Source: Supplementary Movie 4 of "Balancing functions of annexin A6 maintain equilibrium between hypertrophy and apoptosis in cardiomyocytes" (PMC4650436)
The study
The authors treat cultured H9c2 cardiomyocytes (a rat heart cell line) with hypertrophic agonists such as phenylephrine (PE) for up to 72 h, and raise or lower the calcium-dependent phospholipid-binding protein annexin A6 (Anxa6) to test its part in hypertrophy, mitochondrial behaviour and cell death.

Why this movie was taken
It is a knockdown condition. Cells were transfected with Anxa6 shRNA, infected with mito-RFP baculovirus and treated with PE for 48 h, then filmed by time-lapse live confocal microscopy. Green is tGFP, a marker of shRNA expression; red is mito-RFP, which labels mitochondria. Red over green looks orange or yellow. A neighbouring cell with tGFP below threshold is also in the field. Single panel with an enlarged inset and a white arrowhead. The printed clock runs from 00:00:00 to 06:39:30; its units are not stated. There is a scale bar, but its length is not given in the text available.

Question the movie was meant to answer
What are the shape, arrangement and movement of mitochondria in a PE-treated cell expressing Anxa6 shRNA, and do they change over the recording?

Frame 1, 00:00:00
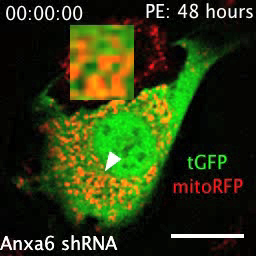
This H9c2 cell is under sustained hypertrophic drive with its Anxa6 targeted for knockdown, and the question is how its mitochondria are shaped and how they move. Phenylephrine acts on α1-adrenergic receptors, which signal through Gq to release calcium and activate PKC, promoting growth that raises energy demand. Mitochondria normally adapt by fusing (mitofusins, OPA1), dividing (Drp1) and travelling on microtubules. Annexin A6 binds phospholipids when calcium rises; in fibroblasts, its loss has been reported to fragment mitochondria, with Drp1 implicated.

The cell expresses the shRNA construct strongly: tGFP fills the cytoplasm and nucleus, leaving darker patches that are probably nucleoli. The frame cannot show how far Anxa6 protein has fallen. The mitochondria are mostly short rods and dots rather than a long connected network, although the coarsely sampled inset could merge neighbours or break up thin tubules. They crowd around the nucleus, chiefly on one side, and are sparse in the long tapering process, so few occupy that extension. The cell is still spread, with a smooth, intact nucleus and no obvious blebbing. The adjacent mito-RFP-positive cell has little tGFP, making it a possible low-expression comparison. Movement cannot be judged from one frame.

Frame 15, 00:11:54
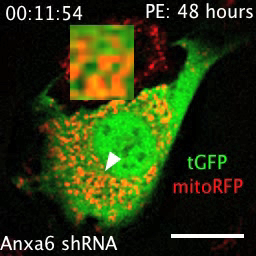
The mitochondria cannot yet be called still, because this frame repeats the opening exposure while the clock advances. The rods and dots beside the nucleus, in the peripheral cytoplasm and in the small side protrusion match down to their finest grain, which no living cell imaged twice would do. Nothing here reports transport, fission or fusion, or their absence, and the unchanged border and nucleus say no more about retraction or blebbing.

The printed time should therefore not be read as about twelve minutes of observed immobility. The distinction matters because H9c2 mitochondria can change quickly: in the paper's companion recordings of other PE-treated cells, mitochondria bend, shift and exchange neighbours over a few minutes if those clocks read minutes and seconds. Weak motor engagement, tethering to cytoskeleton or ER, or calcium-bound Miro halting transport under PE could make this cell quieter, but those guesses need a second exposure. The low-tGFP neighbour is part of the same held image, so it offers no comparison yet.

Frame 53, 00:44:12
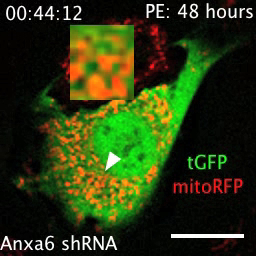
The mitochondria hold their arrangement in this second exposure, which has just replaced the first and is the first real test of movement. The perinuclear rods and dots, the cluster on the far side of the nucleus and those in the side protrusion remain where they were, with a typical shift below 1% of the nucleus's width. In the long process a few small mitochondria sit near the fork, as they did at the start, while the shaft is still almost empty; none has visibly moved into it. Back-and-forth movement between exposures could be missed.

Near the arrowhead, a chain of mitochondria now looks interrupted. The two lower bodies keep the shared base they already had at 00:00:00, so that contact is not new. Drp1-driven fission, the end of a simple contact, or a slight tilt out of the optical section could each interrupt the chain. Two snapshots do not show its course, and these bodies are close to the limit of the sampling, so I would not count it as a remodelling event.

The neighbour's visible mitochondria also keep their places, so low displacement cannot be assigned to Anxa6 knockdown. The cell remains spread, with an intact nucleus and no blebbing.

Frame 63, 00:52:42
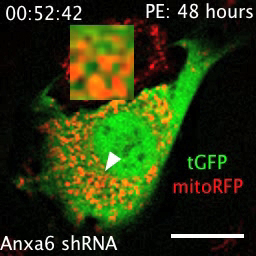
The mitochondria give no new information over this interval, because the second exposure is still on display. The interrupted chain near the arrowhead and the shared base of the two lower bodies are the same picture, so their persistence shows neither a stable junction nor an absence of fission or fusion. The low-tGFP neighbour's mitochondria are equally part of the held image.

The exposure itself does show the cell retaining its tGFP, a soluble protein that would be expected to leak out if the plasma membrane ruptured, so gross membrane failure had not occurred when it was taken. The mito-RFP says less about mitochondrial health: it marks where the organelles are, and protein already imported can remain after membrane potential falls, so their energetic state under PE stays unknown.

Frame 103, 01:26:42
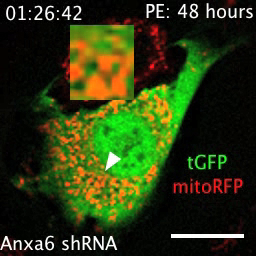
The mitochondria stay where they were across the cell in this third exposure, while those near the arrowhead appear more closely connected. The two bodies joined at their base now share a broader bridge, and one also looks more continuous with a mitochondrion just above it. Outer-membrane tethering by mitofusins followed by OPA1-driven inner-membrane fusion could produce this, but so could organelles pressing together or tilting within the optical section. Showing fusion would require seeing matrix contents mix, which a uniform mito-RFP label cannot reveal. Only the before and after were imaged, so the change could have been gradual or sudden.

The basal contact has now appeared in three separate exposures, making lasting proximity more credible, whereas the new connection is a reason not to read these organelles as steadily fragmenting. Any remodelling is local: the shaft of the long process stays nearly empty, with only the same few mitochondria near its fork, and the low-tGFP neighbour's mitochondria also hold their places.

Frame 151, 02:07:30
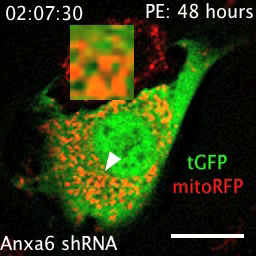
The mitochondria near the arrowhead and across the cell show nothing new here, because the third exposure is still being held. The broad bridge, the link to the mitochondrion above and the open space between the lower bodies are therefore one observation, not a contact that has endured. In HeLa cells imaged every few seconds, a fused pair can separate again in under a minute (PMC3359327); a held image cannot tell such a transient fusion from stable union or tethering, so I would not choose between them.

This exposure shows rods and dots that are neither swollen nor collapsed onto the nucleus, changes that often accompany mitochondrial injury. Much of this short, scattered shape was present in the first exposure, so it was probably set before filming, during the 48 h of PE and knockdown. The low-tGFP neighbour is unchanged for the same technical reason and adds no comparison.

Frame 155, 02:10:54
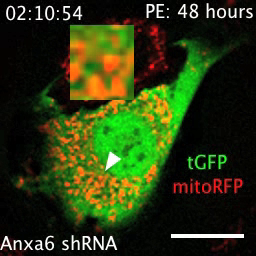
The mitochondrion above the pair near the arrowhead now looks more separate: in this fourth exposure the link to its neighbour has given way to a darker gap, while the two lower bodies remain joined at their base. Drp1 constriction, often begun where ER tubules wrap the organelle, could produce such a separation. So could the end of a contact that never fused, or a slight tilt out of the section. The moment of change fell between exposures, so it cannot be timed or called fission.

The upper link was therefore seen in only one exposure, which argues against lasting fusion there and no longer counts against fragmentation. The basal contact has now appeared in four, so stable tethering or continuity is more credible at that site.

The wider arrangement persists in the new exposure, including in the low-tGFP neighbour, supporting low net displacement without tying it to Anxa6 knockdown. The nucleus stays intact.

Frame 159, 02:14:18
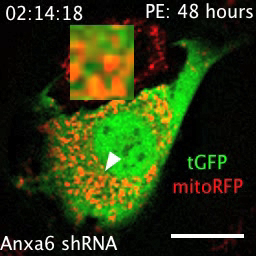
The mitochondria offer no new evidence over this short interval, since the fourth exposure is still displayed. The upper one near the arrowhead stays separate and the two lower bodies keep their basal contact only because the picture is the same. In other cells, sister mitochondria often part after fission as kinesin or dynein pulls one along a microtubule, or one may soon fuse again. Whether either follows here cannot be judged until the next exposure, so the gap remains open to division, the end of a simple contact, or a tilt.

The low-tGFP neighbour's mitochondria belong to the same held image and add nothing for or against an Anxa6 effect. This exposure shows a spread cell with an intact nucleus and retained tGFP, and no sign of death beginning.

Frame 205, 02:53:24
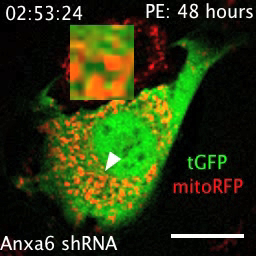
The mitochondria near the arrowhead shift their contacts in this fifth exposure without leaving their places. The two lower bodies now share a thicker base, and the right-hand one appears to reach the mitochondrion along its outer side, which also looks joined to the upper body. The space on the upper body's other side looks darker and more open. Gain and loss of contact among the same neighbours suggests organelles that jostle or tilt while tethered, probably to ER or cytoskeleton. Fusion remains possible, but its course between exposures was not imaged, and at this sampling a small shift can look like a new contact. The basal contact has now appeared in all five exposures, strengthening the case for a stable junction.

Elsewhere, rods and dots keep their positions, as do the low-tGFP neighbour's. The thin forked end of the long process keeps its tGFP and both arms, so the cell shows no retraction there.

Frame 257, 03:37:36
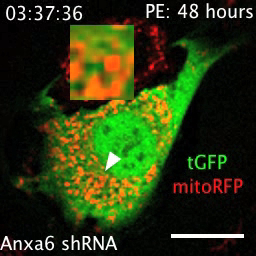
The mitochondria near the arrowhead rearrange their contacts in this sixth exposure without changing places. The two lower bodies now share a broad, continuous base, forming a clearer U-shape. The upper body stays close to the mitochondrion on its outer side, with no clear gain or loss of connection. On the opposite side, neighbouring bodies curve around a darker gap, which could be one bent mitochondrion or several in close contact.

One junction seen in every exposure beside several that come and go fits two fused or firmly tethered mitochondria among loosely apposed neighbours, although slight tilting could mimic part of this.

Outside the lower border, faint tGFP-positive patches now lie in a broken line roughly parallel to the cell edge, where earlier exposures show none. They may be the rim of a thin sheet of this cell beginning to thicken or ruffle, or something entering focus; one exposure cannot decide.

Across the cell, the rods and dots are still recognisable in their old positions, as are the low-tGFP neighbour's, so low net displacement remains better supported and still cannot be tied to Anxa6. The forked end stays extended.

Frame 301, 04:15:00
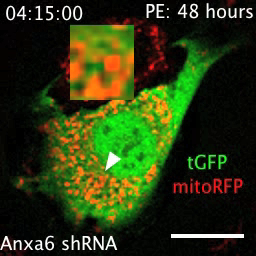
The mitochondria show nothing new over this interval, because the sixth exposure is still displayed: the U-shaped junction, the upper body and the rods and dots elsewhere are the same observation as before. Contacts near the arrowhead have differed only from one exposure to the next, as they must if nothing was imaged in between. Jostling on tethers is therefore an inference from separate snapshots, not a motion that was seen.

In adult cardiomyocytes, the spatial arrangement of mitochondria restricts their movement (PMC4784719). H9c2 cells are myoblast-like and usually lack an ordered myofibril lattice, so confinement of that kind is an unlikely reason for the low net displacement between exposures. Weak motor engagement or tethering remains plausible. Cooling or light stress during filming could also slow both cells, and would not depend on Anxa6. The low-tGFP neighbour is held in the same image and adds no new comparison.

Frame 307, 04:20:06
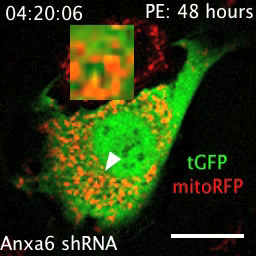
The mitochondria near the arrowhead change contacts again in this seventh exposure while holding their places. The inner pair keeps its U-shaped base, but its arms look slimmer, and one now nearly reaches the upper body, which also appears to meet the mitochondrion on its outer side. On the opposite side, the bodies that curved around a darker gap now look separate, so one bent mitochondrion is less likely than several in close contact.

Opposite changes so close together do not suggest a net shift toward fission or fusion. Balanced remodelling could do this, but so would small tilts of tethered organelles through the optical section. tGFP mixes more strongly with mito-RFP at one slimmer arm's tip, which would fit a tip leaving focus.

Outside the lower border, the faint tGFP patches now line up as a thin strand parallel to the cell edge. Their return in a second exposure makes a real structure more likely, perhaps the rim of a thin lamella or a ruffle.

Across the cell and in the low-tGFP neighbour, mitochondria keep their positions, still giving no Anxa6-specific difference.

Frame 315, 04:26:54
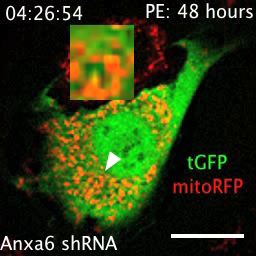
The mitochondria give no new information over this short interval, because the seventh exposure is still displayed. The inner pair's U-shaped base, its slimmer arms and the tip where tGFP mixes with mito-RFP are unchanged only as a repeated picture. A tip drifting through focus would be expected to look different in another exposure, so this neither supports nor weakens the focus explanation.

The same holds for the upper body close to that tip and the separate bodies on the opposite side: neither fusion nor fission could be seen to progress here. The low-tGFP neighbour and the strand outside the lower border also belong to the held image. What the exposure does show is a PE-treated cell that is still spread, with its tGFP retained and its nucleus intact.

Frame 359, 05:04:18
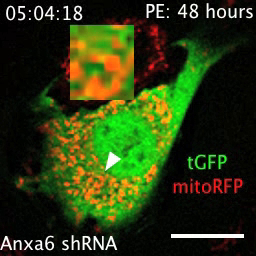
The mitochondria near the arrowhead change contacts in this eighth exposure without leaving their places. The inner pair keeps its shared base, and the arm whose tip had blended with tGFP is broad and rich in mito-RFP again. This reversal fits a tip that left and re-entered the optical section better than one pinched off by fission, although regrowth of the tip could also produce it.

The upper body now seems bridged to the small mitochondrion on its inner side. Which neighbours appear joined changes from exposure to exposure, so a single new bridge is weak evidence of fusion. Only the basal junction has been present throughout, consistent with fused or tightly tethered organelles.

The thin tGFP strand outside the lower border is still there and lies slightly nearer the cell edge than when it first appeared. A lamellar rim folding back as a ruffle would move this way, but the shift is very small.

Elsewhere the short rods and dots remain in place without visible swelling or further clustering. The low-tGFP neighbour's mitochondria also hold their positions, so low net movement still cannot be attributed to Anxa6 knockdown. The PE-treated cell stays spread, with its nucleus intact.

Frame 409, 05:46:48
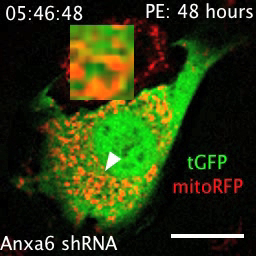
The mitochondria near the arrowhead change contacts once more, in this ninth exposure, without leaving their places. The bridge from the upper body toward its inner side is now a smooth band, with the small mitochondrion there no longer distinct. On the outer side, the upper body appears to meet its long neighbour, whose lower part has given way to tGFP-rich cytoplasm. Fusion or overlap could smooth the band, and tilting or constriction could thin the neighbour; the steps between exposures are unseen, so neither is established. The inner bridge has now been seen in two exposures, making contact there somewhat more credible, and the basal junction also persists.

The tGFP strand outside the lower border stands out about twice as strongly as before. The cell is probably remodelling a thin margin there, by thickening or ruffling, although a structure rising into focus would also brighten.

Most mitochondria remain short and in place. In cultured neonatal cardiomyocytes, 24-48 h of high-dose norepinephrine, which acts on both α1- and β-receptors, activates Drp1 through calcineurin (PMC6316402), so PE could contribute to this shape independently of Anxa6 loss. The low-tGFP neighbour's mitochondria hold their positions too, and the treated cell stays spread.

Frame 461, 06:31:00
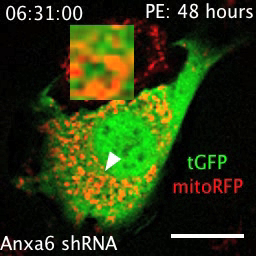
The mitochondria near the arrowhead exchange contacts in this tenth exposure while holding their places. The upper body now looks continuous along its outer side with the basal pair, forming a hook around tGFP-rich cytoplasm. Its inner bridge has broken up, with the small mitochondrion distinct again, so I was wrong to give that bridge more credit as a lasting contact. Fusion outside and fission inside could produce this pattern, but so could tethered organelles tilting through the optical section; the order of the two changes is unknown.

The basal junction persists in every exposure so far, still the best candidate for fusion or firm tethering. Elsewhere the rods and dots remain short and in place, as do the low-tGFP neighbour's mitochondria, so low net displacement cannot be tied to Anxa6 knockdown.

The strand outside the lower border has become a continuous tGFP-positive line parallel to the cell edge, the strongest it has been. Its steady gain over several exposures makes local remodelling of a thin margin more likely than chance noise, though focus is not excluded. The forked end of the long process keeps its tGFP, and the cell body stays spread with its nucleus intact.

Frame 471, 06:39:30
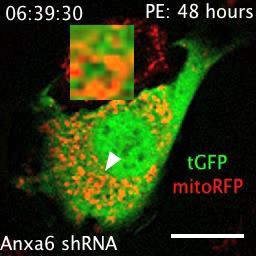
The mitochondria show no new behaviour over this last interval, because the tenth exposure is still displayed, with its hook beside the arrowhead, basal junction and separate small mitochondrion.

The whole recording therefore samples this PE-treated shRNA cell only ten times. Across those exposures it keeps short, mostly separate mitochondria crowded around its nucleus, with local contact changes but no visible long-range transport or progressive fragmentation. Typical net displacement from first to last is under 1% of the nucleus's width. Their shape was therefore probably set before filming.

How abnormal that is depends on the unstated clock. It gains 51 units per displayed frame and each exposure is shown for 51 frames. The exposures may really have been taken about 51 seconds apart, making the recording under eight minutes; the companion recordings, stepping 10 or 12 units per image, also last about five. Read literally, the exposures would be 43 minutes apart, and such near-identical mitochondria would be hard to explain in a healthy cell. Over minutes, the mitochondria still look stiller than those in the companion PE-treated cells, but those differ in label and magnification, and the neighbour here behaves alike, so this movie alone cannot assign the state to knockdown. The cell ends still spread, with tGFP retained and no visible sign of death.

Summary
This H9c2 cell, under PE drive and expressing Anxa6 shRNA, keeps a population of short, mostly separate mitochondria around its nucleus from 00:00:00 to 06:39:30. PE acts through α1-receptors, Gq and calcium. Mitochondrial shape balances mitofusin/OPA1 fusion against Drp1 fission, while microtubule motors and tethers set position. Anxa6 binds membranes when calcium rises, and fibroblasts lacking it have fragmented mitochondria, which a Drp1 inhibitor prevents (PMC3544845).

The movie contains only ten separate exposures, each held on screen while the clock advances, so stillness between them carries no information. From exposure to exposure most rods and dots hold their places, and the shaft of the long process stays nearly empty. Near the arrowhead, a pair shares a base in every exposure; it is joined more broadly by 01:26:42, has slim arms at 04:26:54, and forms part of a hook with the upper body by 06:39:30. Fusion, fission and tilting cannot be separated, because the course between exposures was not imaged. The cell stays spread, with tGFP retained and its nucleus intact, but a tGFP-positive strand builds up outside its lower border over the second half.

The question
The mitochondria are short rods and dots, mostly unconnected at this resolution, clustered around the nucleus and chiefly on one side. Typical net displacement over the recording is below 1% of the nucleus's width, with no visible long-range transport and no progressive fragmentation or elongation; only local contacts change. The frames at 00:00:00 and 06:39:30 show the preserved arrangement, and those at 01:26:42, 02:53:24 and 04:26:54 show the contact changes.

The movie answers the descriptive question partly: shape and arrangement fairly well, movement less so. Ten snapshots miss back-and-forth motion and brief fusions, and the interval is uncertain: 43 minutes if the clock is literal, but more probably about 51 seconds, since each exposure fills 51 frames and the companion recordings last about five minutes. In those companions, wild-type and Anxa6-EGFP cells after 48 h of PE still have some tubules that bend and rearrange visibly, so this cell looks more punctate and stiller, although label and magnification differ. The movie does not itself show that knockdown causes this, since the low-tGFP neighbour is similarly still and Anxa6 protein is not measured.

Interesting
First, the strand outside the lower border is absent early, faint from 03:37:36, and strengthens to a continuous line by 06:31:00, while shifting slightly toward the cell. It runs parallel to the edge, so the rim of a thin sheet thickening or folding back as a ruffle fits better than a retraction fibre; a neighbour's edge or a focus change is possible. Confidence is moderate that it appears, low about what it is; an actin reporter with interference reflection imaging of adhesions would test it.

Second, mitochondria are scarce in the shaft of the long process although tGFP fills it, while a handful sit near its fork throughout. The distal group shows that mitochondria can reach the far end, so weak ongoing transport or passage through the shaft outside this optical section could explain the gap. I am confident of the distribution in this section, but not of its cause; z-stacks with tubulin and tracking in control, shRNA and shRNA-resistant Anxa6 rescue cells, with and without PE, would test this.

Third, the cluster between the nucleus and the long process changes its fine pattern more than the rest, though still within its place. Motility may differ between regions of the cell; faster imaging with photoactivated matrix protein would separate fusion from jostling. Confidence is low to moderate.

